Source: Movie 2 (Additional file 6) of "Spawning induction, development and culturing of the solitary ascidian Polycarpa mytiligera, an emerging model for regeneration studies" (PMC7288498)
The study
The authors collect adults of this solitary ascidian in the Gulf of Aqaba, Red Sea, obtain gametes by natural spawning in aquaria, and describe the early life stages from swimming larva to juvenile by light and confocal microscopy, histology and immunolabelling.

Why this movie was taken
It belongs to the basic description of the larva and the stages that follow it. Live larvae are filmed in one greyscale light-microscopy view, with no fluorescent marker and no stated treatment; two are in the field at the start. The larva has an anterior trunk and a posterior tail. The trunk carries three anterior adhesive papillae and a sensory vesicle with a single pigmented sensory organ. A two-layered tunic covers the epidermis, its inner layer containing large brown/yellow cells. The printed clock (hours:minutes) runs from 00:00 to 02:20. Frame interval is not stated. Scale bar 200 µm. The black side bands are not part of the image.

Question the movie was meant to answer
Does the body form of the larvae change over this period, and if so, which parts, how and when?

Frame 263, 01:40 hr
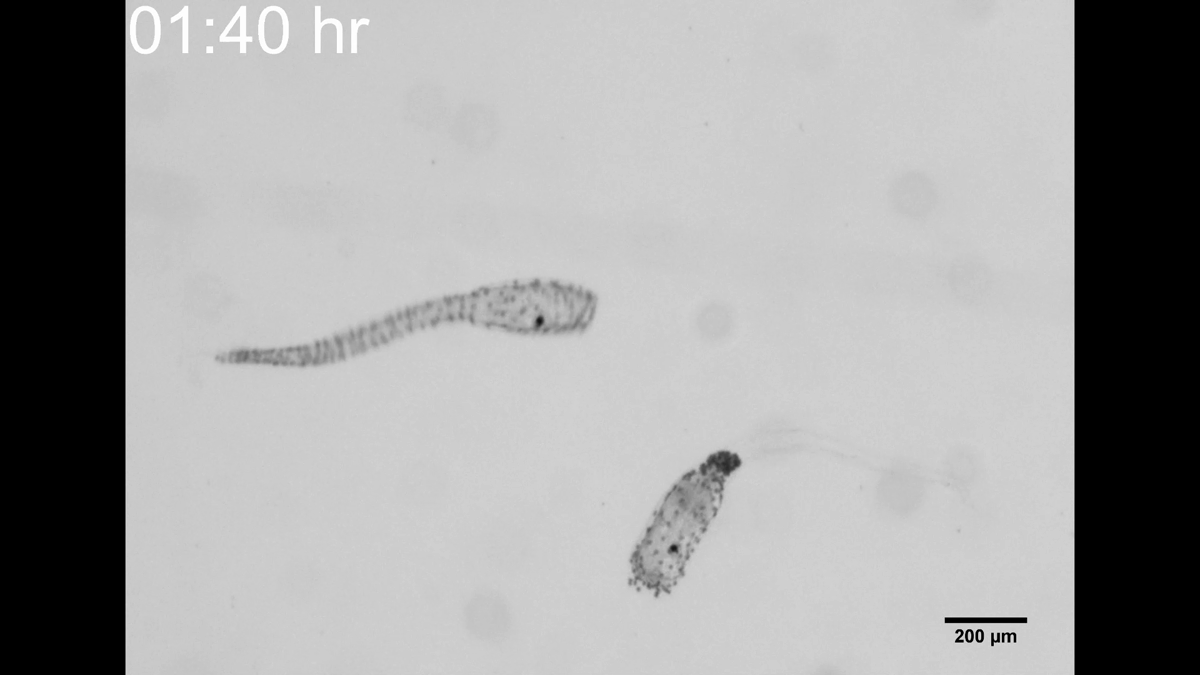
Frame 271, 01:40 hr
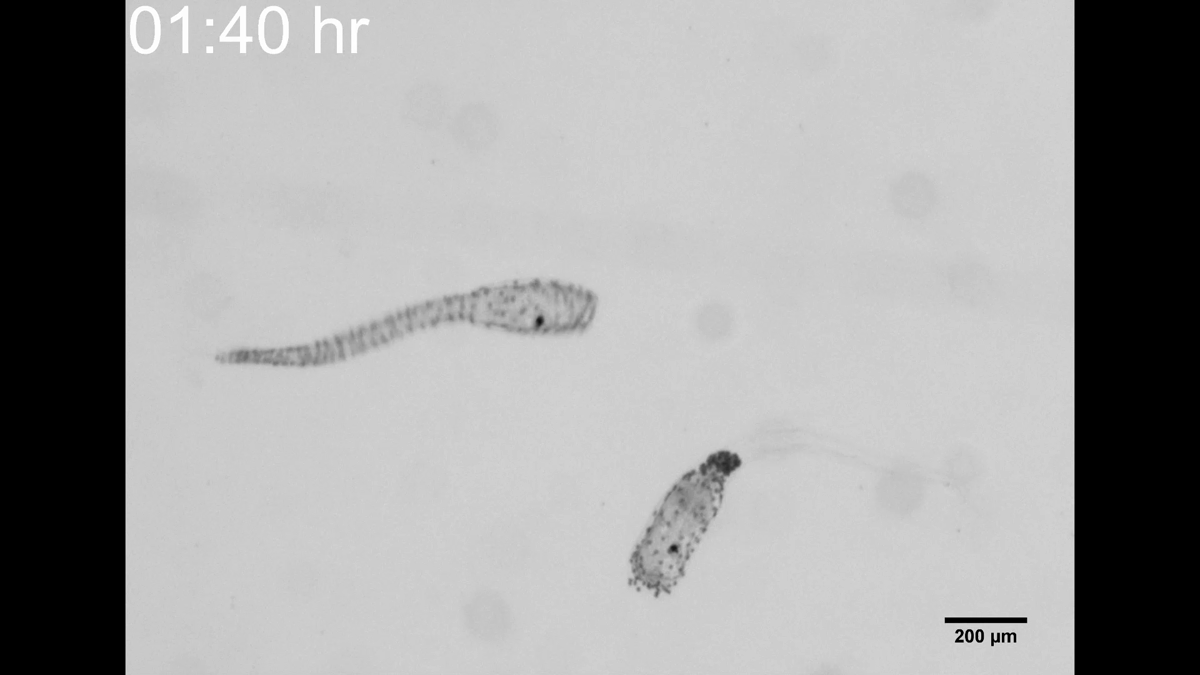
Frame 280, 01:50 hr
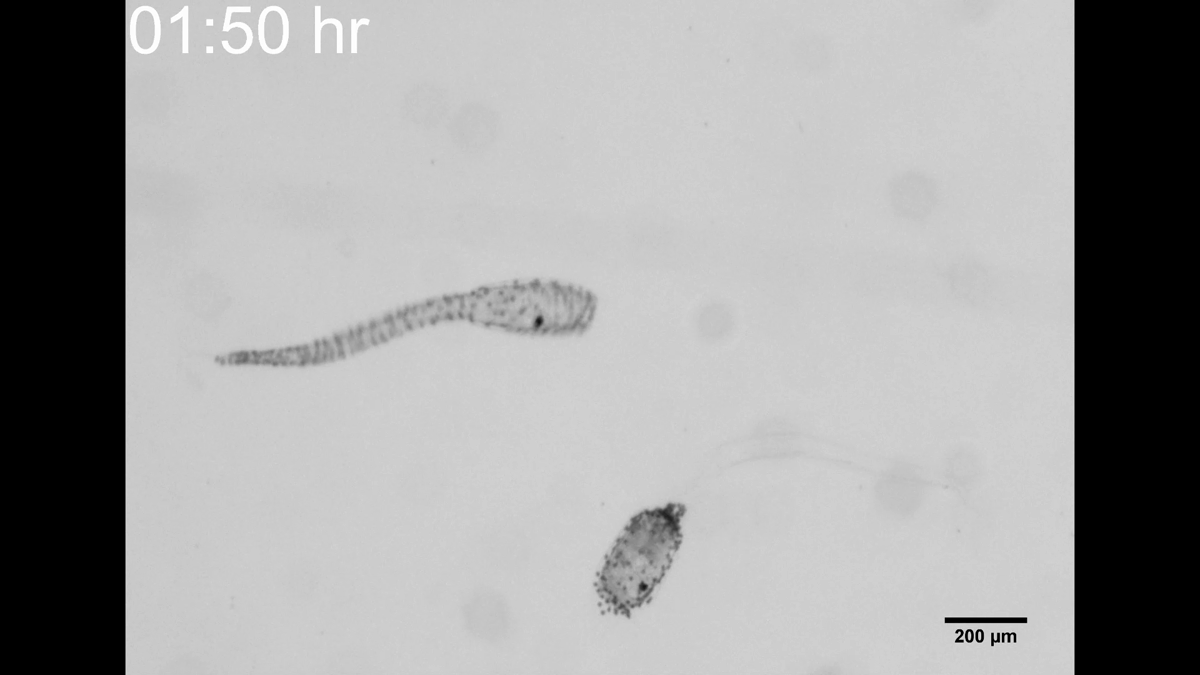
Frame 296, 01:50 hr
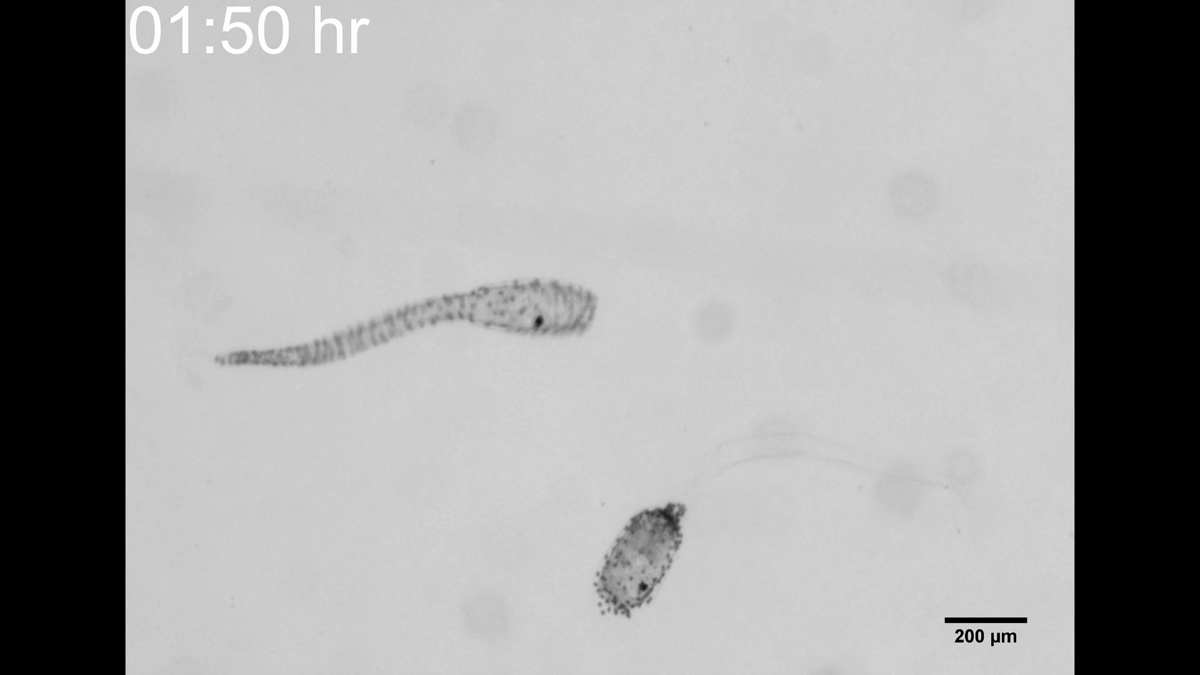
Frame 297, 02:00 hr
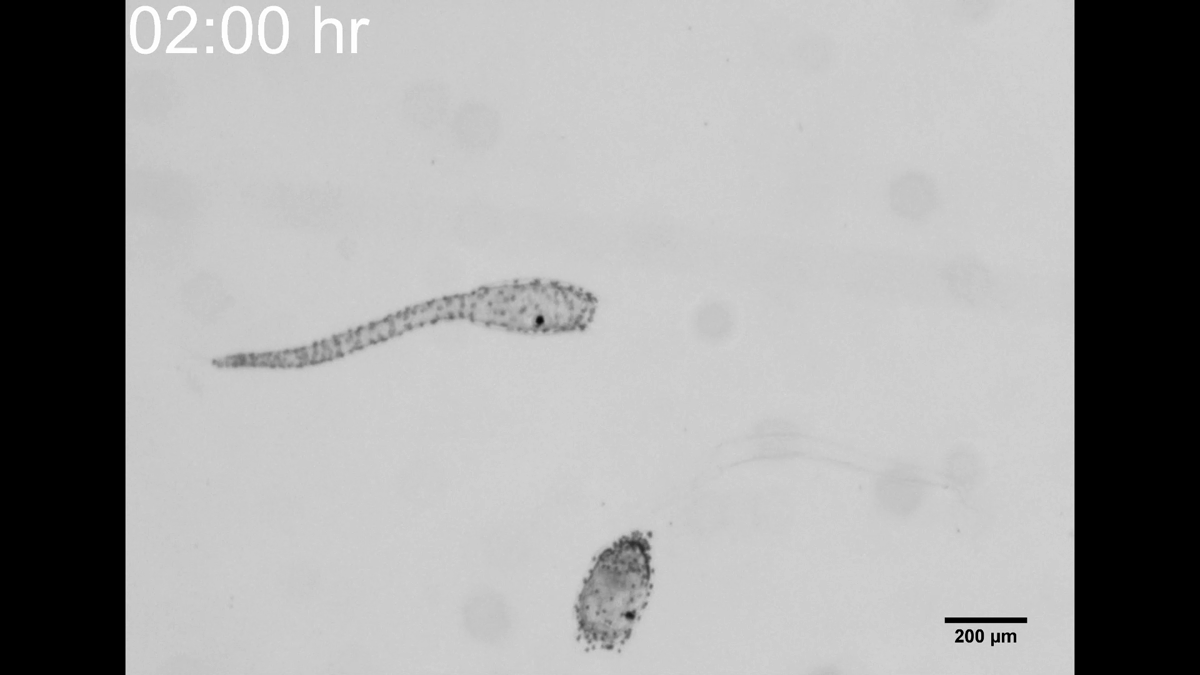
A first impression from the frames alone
A hollow, cell-free outer covering keeps the arch and hook of the tail while pigmented cells leave with the body. Seen: from 01:40 a faint double outline as wide as the tail follows the arch and ends in the hook. It carries no resolved pigmented cells, does not collapse over 40 minutes and does not follow the departing animal. The terminal dark fleck had already moved forward with the tail tip at 01:30. Known: the larval tunic has two layers, with the pigmented cells in the inner one, and the outer tunic is lost in Ciona. Inference: slippage occurs between the layers, so the outer layer is shed as a cast while the inner layer with its cells is retained. What releases the layers, and what stiffens or sticks down the cast, is unexplained.

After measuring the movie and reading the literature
Sea squirt tail slips out of clear sleeve
In the one larva filmed pulling in its tail, a faint, apparently empty sleeve stayed behind in the bent shape of the tail for at least 40 minutes while the body and its pigmented cells moved away.

The larva of this sea squirt wears two coats: an inner layer holding large pigmented cells, and a clear outer layer that forms the tail fins. Is the outline left after tail resorption a hollow cast of the outer coat? The tests that would decide, labelling or sectioning the empty sleeve, cannot be run on a movie. The outline can be checked; the layer cannot.

The outline is real in the one larva that resorbed its tail, in 5 of 5 images. The second larva never resorbed. The movie has only 15 distinct images. Two thin walls follow the old arch, 2 to 5 grey levels darker than background, while sham paths stay within 1 level, and the space between is close to background. One weak fleck remains near the tip and may be debris or a remnant.

Several measurements cut against the first account. The sleeve is not as wide as the tail: 44 um at 01:40 and 51-54 um later, against 63 um. It shifted 7-15 um between 01:40 and 01:50, although afterwards it held still within a pixel while the animal moved about 120 um. The early slip of the tail tip, 47-52 um between 01:20 and 01:30, follows a 23 um movement in the step before, and the drop in body length then lies within the scatter of the control larva. What supports real slipping is a faint strand in the vacated hook at 01:30, which persists in all five later images.

The best explanation is that the tail and its pigment-bearing inner tunic are drawn out of outer tunic. The paper's Fig 5j shows this midway, with the outer layer labelled around an emptied tail space, and Fig 5f places the cells in the inner layer. Yet the walls in the movie lie at or inside the tail outline, whereas the outer layer arrowed in Fig 5j lies well outside it. A cuticle between the layers, or of the inner layer, remains possible. A mucus track fits poorly. Release mechanism, stiffness and adhesion are untested.

The source paper thus partly shows the phenomenon, and in Ciona the outer compartment and cuticle are gone by early axis rotation. What is left as new is small: in one larva the empty sleeve persists at least 40 minutes and does not follow the body. No other movie contains tail resorption. This is an ordinary ascidian event, of low interest.

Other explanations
(a) Sleeve is, or includes, a cuticle of the inner tunic or between the layers, with the cells drawn out of it: about 18%. For: walls at or inside the tail outline. Against: the resorbing tip in Fig 5j keeps its own thin clear cover. Not excluded.
(b) Mucus or adhesive track: about 4%. For: faint, stationary. Against: paired continuous walls, a strand in the hook before the body left, wall spacing that increases after evacuation.
(c) Epidermal or cellular residue: about 2%. For: one weak fleck. Against: path centre near background, no other spots of tail-cell contrast; unpigmented cells cannot be ruled out.
(d) Ghost, frame blending or dirt: under 1%. Walls shift while specks stay; sham paths are flat.
Stiff or stuck: a light film in still water may keep its shape with neither; the movie does not separate them.

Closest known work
Nearest: PMC7288498 (opened; source), Fig 5j: tail withdrawing inside labelled outer tunic. Left as new: only that, in one larva, the empty sleeve persists at least 40 min and does not follow the animal.
PMC7578030 (opened; Ciona): outer tunic compartment and outer cuticle no longer present at early body axis rotation, tunic cells in the definitive tunic; 'tunic remnant at the tail tip' at adhesion. Same fate of the layers; no tail-shaped cast in the passages read.
PMC10986139 (opened; Phallusia): larval tunic and fins; passages read do not follow shedding.
PMC8965075 (opened; Ciona savignyi): narrow tail tunic and tunic-cell loss on miRNA overexpression; no shedding in passages read.
PMC11988888 (opened; Styela clava): faster tail regression than Ciona; no sleeve in passages read.
PMC10923776 (abstract only): contraction, migration and apoptosis in Ciona tail regression.
Classical print work on larval cuticle shedding was not reachable; from memory it is textbook, which is a lead, not a test.

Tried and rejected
Frame blending or ghosting (sham paths flat; walls shift independently of specks). Reading round blobs or specks as cells in the sleeve. Arc length as proof of early shortening: rejected, control scatter 927-1002 um. The hook profile before 01:30 is unusable because the tail itself fills it. Searching the non-resorbing larva for the same walls found none outside its outline, only faint marks by the tail tip. Cross-correlation for 01:40-01:50 hit its search limit (r=0.57), so wall positions were used. Automated eye-spot tracking failed after 01:40 and was not used. Optical density does not prove that cells are conserved. The speck used as reference is faint before 01:00 (depth 1.6-4.0), so it is a fixed reference only from 01:00 on.

